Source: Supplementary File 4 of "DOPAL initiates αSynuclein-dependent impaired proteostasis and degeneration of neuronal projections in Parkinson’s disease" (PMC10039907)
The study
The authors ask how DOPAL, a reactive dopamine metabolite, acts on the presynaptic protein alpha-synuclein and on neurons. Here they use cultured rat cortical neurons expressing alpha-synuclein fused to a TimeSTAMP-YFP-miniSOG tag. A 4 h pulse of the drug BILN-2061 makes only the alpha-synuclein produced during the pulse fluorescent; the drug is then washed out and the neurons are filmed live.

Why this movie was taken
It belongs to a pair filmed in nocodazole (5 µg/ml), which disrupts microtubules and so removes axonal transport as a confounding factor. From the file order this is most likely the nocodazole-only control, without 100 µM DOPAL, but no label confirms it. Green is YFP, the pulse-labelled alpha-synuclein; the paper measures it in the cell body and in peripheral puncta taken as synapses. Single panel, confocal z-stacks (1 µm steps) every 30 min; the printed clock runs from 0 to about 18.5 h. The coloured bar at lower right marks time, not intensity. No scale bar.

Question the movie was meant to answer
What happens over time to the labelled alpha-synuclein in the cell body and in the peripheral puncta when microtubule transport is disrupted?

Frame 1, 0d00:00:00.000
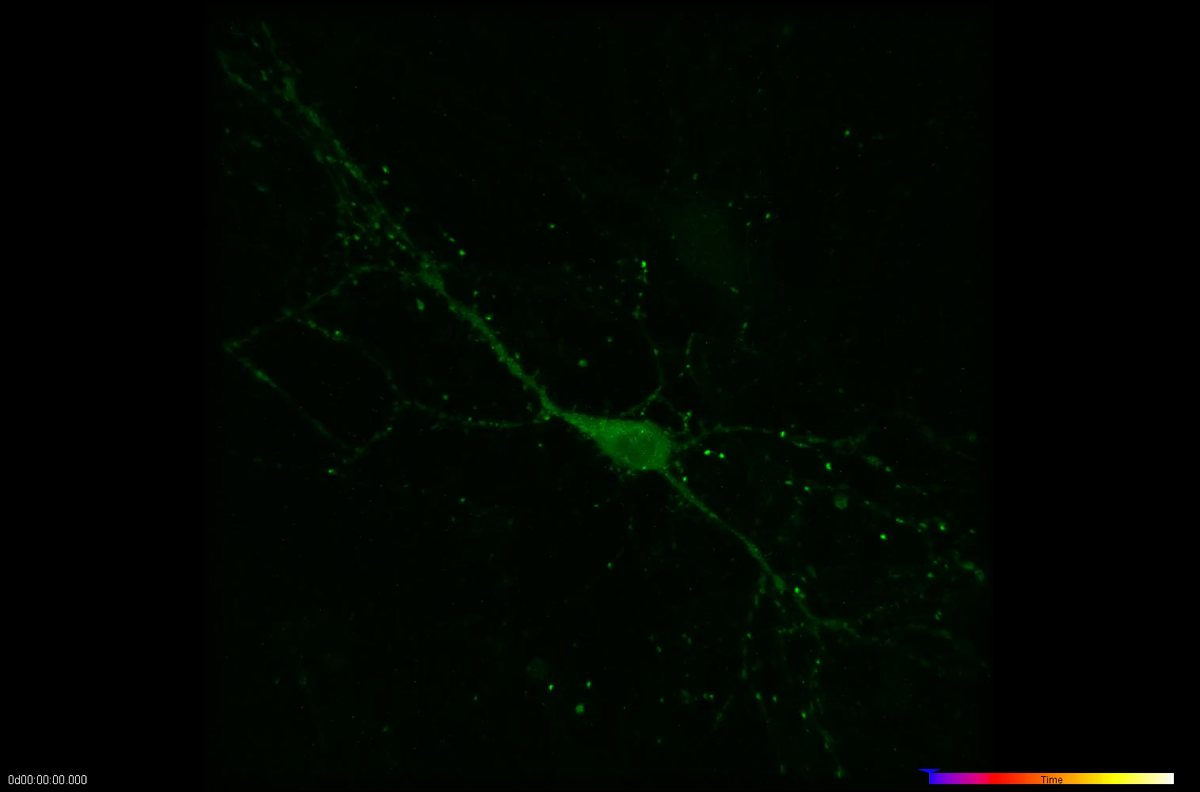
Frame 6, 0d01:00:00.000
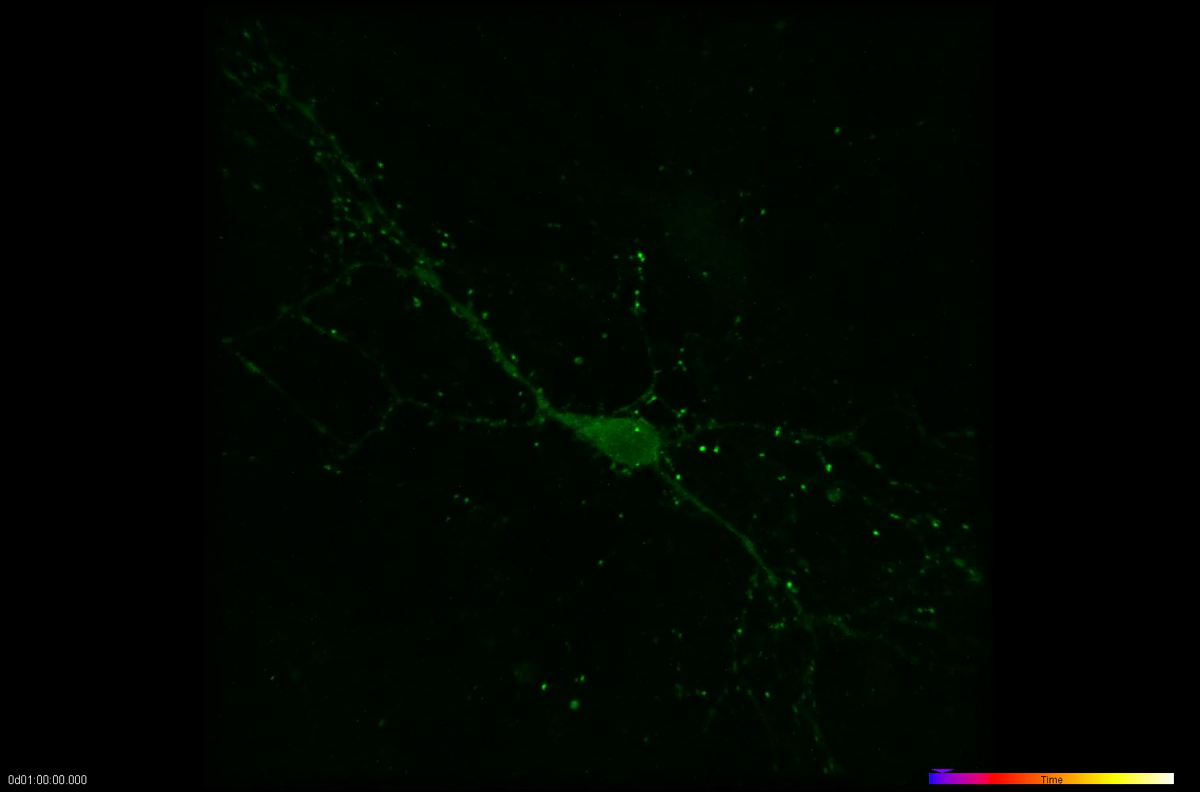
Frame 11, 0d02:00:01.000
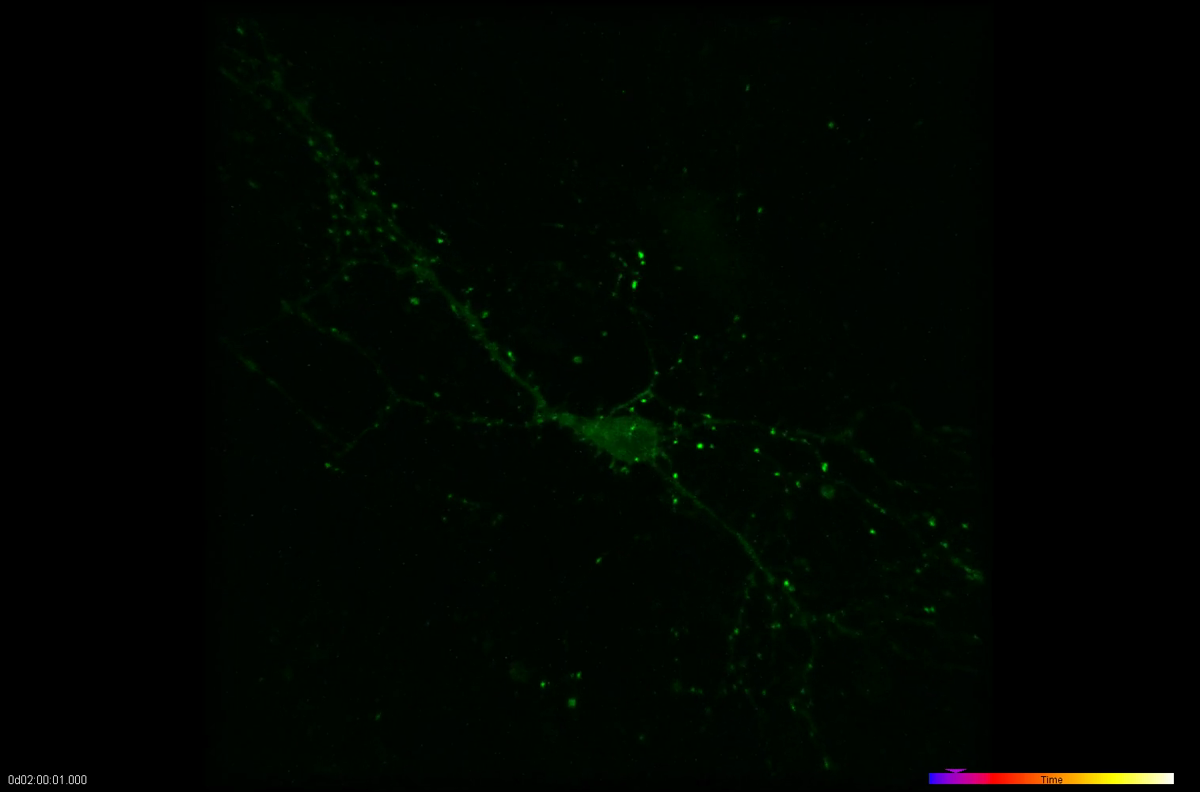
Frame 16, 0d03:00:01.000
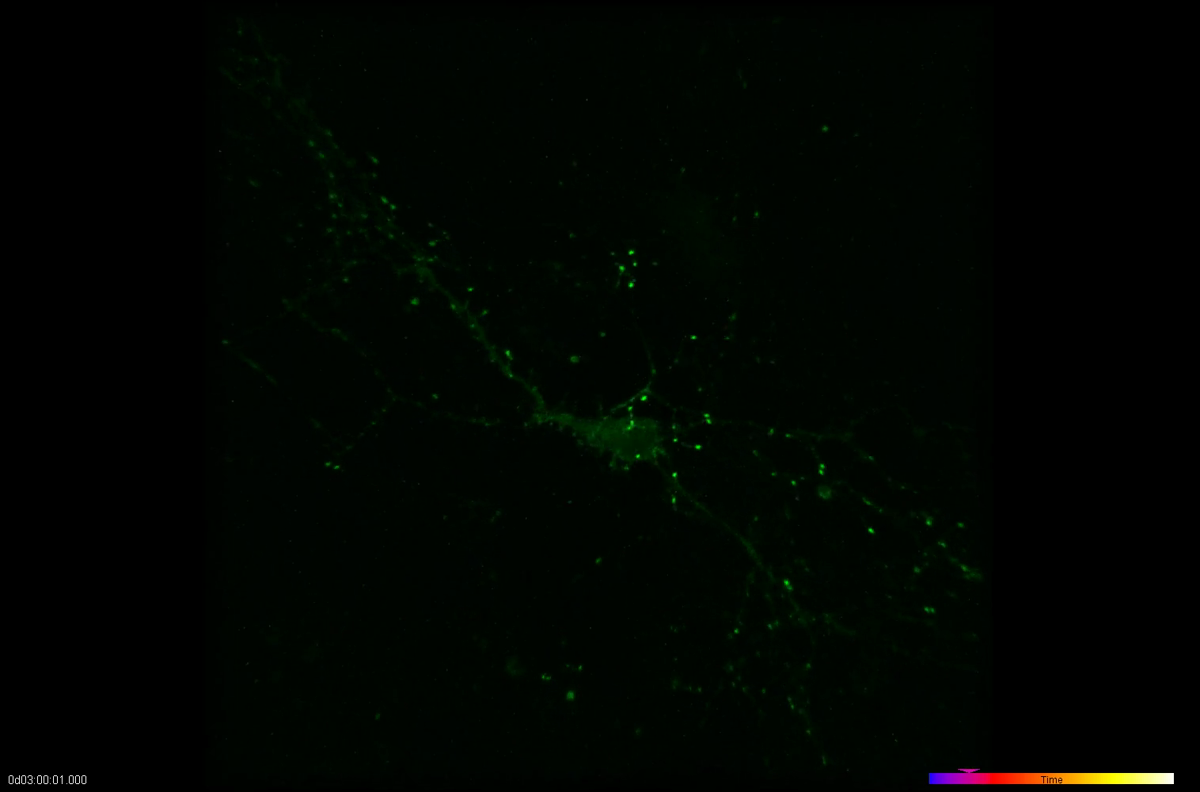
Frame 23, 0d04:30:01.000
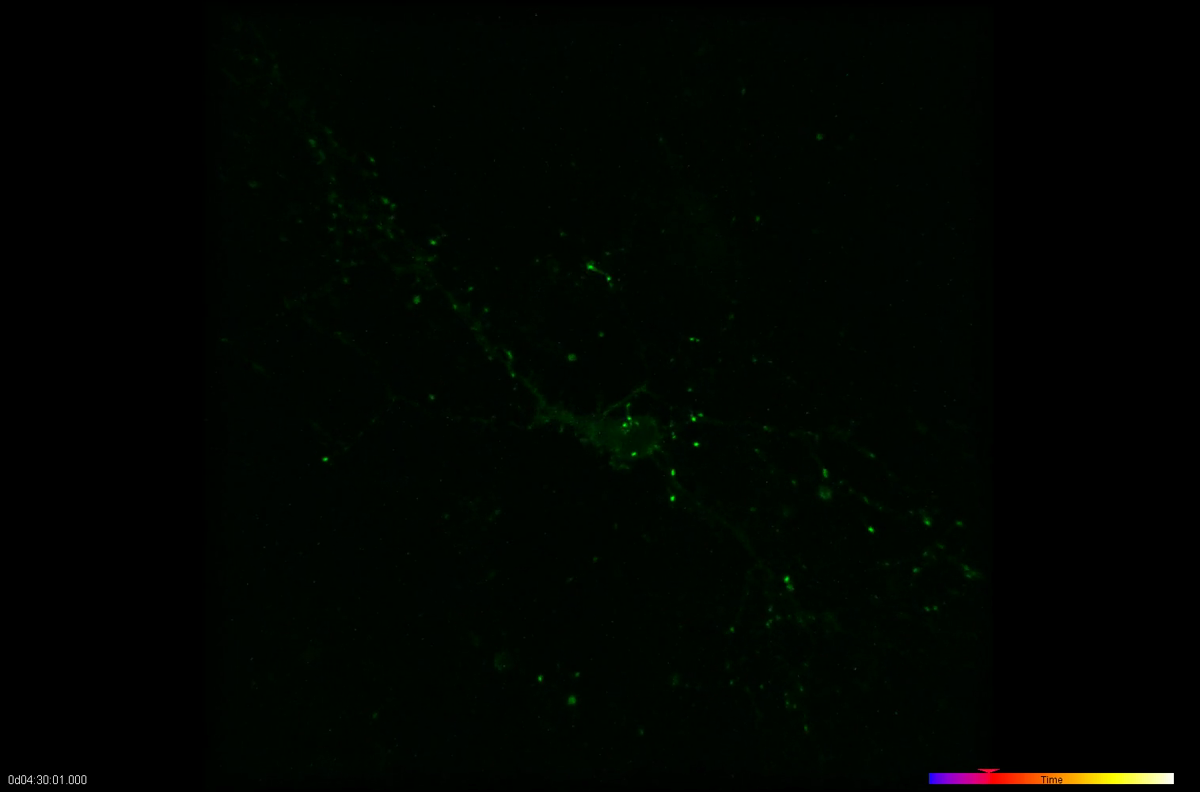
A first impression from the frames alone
The soluble cohort fades at one shared fractional rate near and far from the cell body, and in a second neuron. Seen: the cell body halves about every 2.5 h (notes: about 40% at 3 h, an eighth at 7 h). The apical-like dendrite fades at much the same fractional rate, as does the fainter second cell body. Inference: if the cohort left mainly by draining into the axon, distal dendrite should lag behind the cell body, and neurons of different shape and expression level should differ. A rate independent of place and expression level fits a first-order process acting everywhere: local degradation, bleaching, or instability of the reporter itself. Alpha-synuclein is described as long-lived, so a half-time of hours is odd. One untested possibility is that once BILN-2061 is gone the tag's protease regains activity on molecules already made, so YFP loss would report the tag's fate and not that of synuclein. The main cell body in File 5 keeps most of its signal, which argues against bleaching alone if imaging was matched.

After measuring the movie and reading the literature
Labelled synuclein fades similarly across one neuron
In one neuron with disrupted microtubules, freshly labelled alpha-synuclein loses half its glow in about two and a half hours in the cell body, and at a broadly similar average rate in most measurable branches, but some thin branches start fading later, and the movie cannot show whether the protein or only its label is lost.

What speaks against the claim comes first. If the labelled cohort faded at one rate everywhere, no branch should start late. The soma starts within 0.2 h, yet 5 of 11 measurable shafts show a delay of 0.7 h or more, and for three shafts (delays 0.5, 1.0 and 1.9 h) the bootstrap interval excludes zero. Delay does not track distance (rho 0.32, p 0.34) but tends to be longer in dim shafts, significantly at one of three settings. The shared shaft rate did not replicate in File 2, where five traced shafts gave 1.4 to 23.8 h among crossing axons.

What holds: in this neuron the cell body falls to 0.41 at 3 h and 0.13 at 7 h, half-time 2.4 h. Average half-times over 0-6 h put 9 of 11 shafts within a quarter of that, without a distance trend. One faint neighbouring cell gives about 2.6 h, uncertain from 2.1 to 3.3 h. 'Similar on average, with late-starting branches' is fair; 'one shared rate' is too strong.

Bleaching alone is unlikely: 9 of 10 somata in the two DOPAL movies keep at least 0.59 at 7 h under the same published protocol. Four objects here keep 0.80-0.90 at 9.5 h, but they were chosen because they persist.

Even fading does not locate the loss. Synuclein is highly mobile. In a model with removal only in the soma and assumed D of 5-10 um2/s, a 100 um dendrite tip fades within 0.2 h of the soma's half-time; at 300 um or at lower D it does not. Better evidence against microtubule transport as the main route is that 3 of 3 untreated somata fade at 2.5-3.4 h, awkward for the paper's reading of outward trafficking, though they later re-brighten.

The paper already plots the soma decay (Fig. 4c; 2.6 h), prints this neuron (Fig. 4b) and admits the value may reflect the probe. A HaloTag version in another cell line lasts about a day, so tag and cell type matter. Supp. Fig. 3a draws the protease leaving after wash-out with YFP intact; tag loss is therefore an untested idea that contradicts the drawing, and the original tag paper was not readable.

Seen: the decay and its rough evenness in one neuron. Untested: degradation, tag loss or export as cause. What is new is small: shaft half-times and delays in a single cell. An immunoblot after wash-out, with BILN kept on in one arm, would decide.

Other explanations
1. Bleaching as main cause: about 5%. Against: 9 of 10 somata in the two DOPAL movies keep 0.59 or more at 7 h under the one published imaging protocol (0.2% laser, every 30 min). Four round objects in this stack keep 0.80-0.90 at 9.5 h and 0.67-0.91 at 18.5 h, but I picked them because they persist and they may be autofluorescent; without selection 24 of 178 puncta keep half or more at 9.5 h, median 0.07. Laser settings per file are not stated.
2. Export into the axon as main cause: about 15%. The paper invokes it for untreated cells. Against: untreated and nocodazole somata fade at similar early rates. For: diffusion needs no microtubules, and fast mixing hides where the sink is; delayed branches fit late arrival from the soma.
3. Tag loss rather than synuclein loss as substantial contributor: about 20%. Supp. Fig. 3a draws the protease excising itself after wash-out with YFP staying assembled. Loss of the now separate YFP half is my inference and contradicts that drawing; no test seen.
4. Imaging in HBSS with B27 altering synthesis or autophagy: about 15% as contributor; untested, and shared by all arms.
5. Shrinkage, focus or ill health: about 10% as contributor; processes shift, but structures remain sharp.
(Contributors overlap; these do not sum to 100%.)

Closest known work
Nearest: PMC10039907 (source, opened): same neuron type, drug and soma half-life, and already names the probe as a possible cause. Left as new: only shaft half-times and lags in one neuron.
PMC2868057 (opened in passages): Syn-GFP in mouse cortex; soma mobility <5 s, terminal recovery about 2 min, whole-soma recovery about 1 h of undecided origin. Supports mobility; no pulse-label decay with distance.
PMC8569944 (review, opened in passages): GFP-synuclein moves rapidly in soma and axon; no decay by distance.
PMC12346604 (opened in passages): calls native synuclein long-lived; H4 cells, no imaging decay.
PMC6310896 (opened in passages): TimeSTAMP derivative, incomplete self-cleavage; no wash-out decay in passages read.
PMC3509268 (original YFP TimeSTAMP) and PMC4543534: not openable, so prior tests of tag stability may exist.

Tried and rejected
Corrected on re-check: persistent objects keep 0.80-0.90 (not 0.93) at 9.5 h; delays do follow order along one process (lower branch); the earlier 'observation confirmed' is narrowed. Integrated dendrite profiles (2.3-3.8 h) were contaminated by spines and puncta. Distance trend for half-time, lag, early and late fraction: none at three puncta-exclusion levels. Lag against brightness: significant at one level of three, not corrected for multiple testing. File 2 shafts did not replicate. The original TimeSTAMP paper could not be opened.

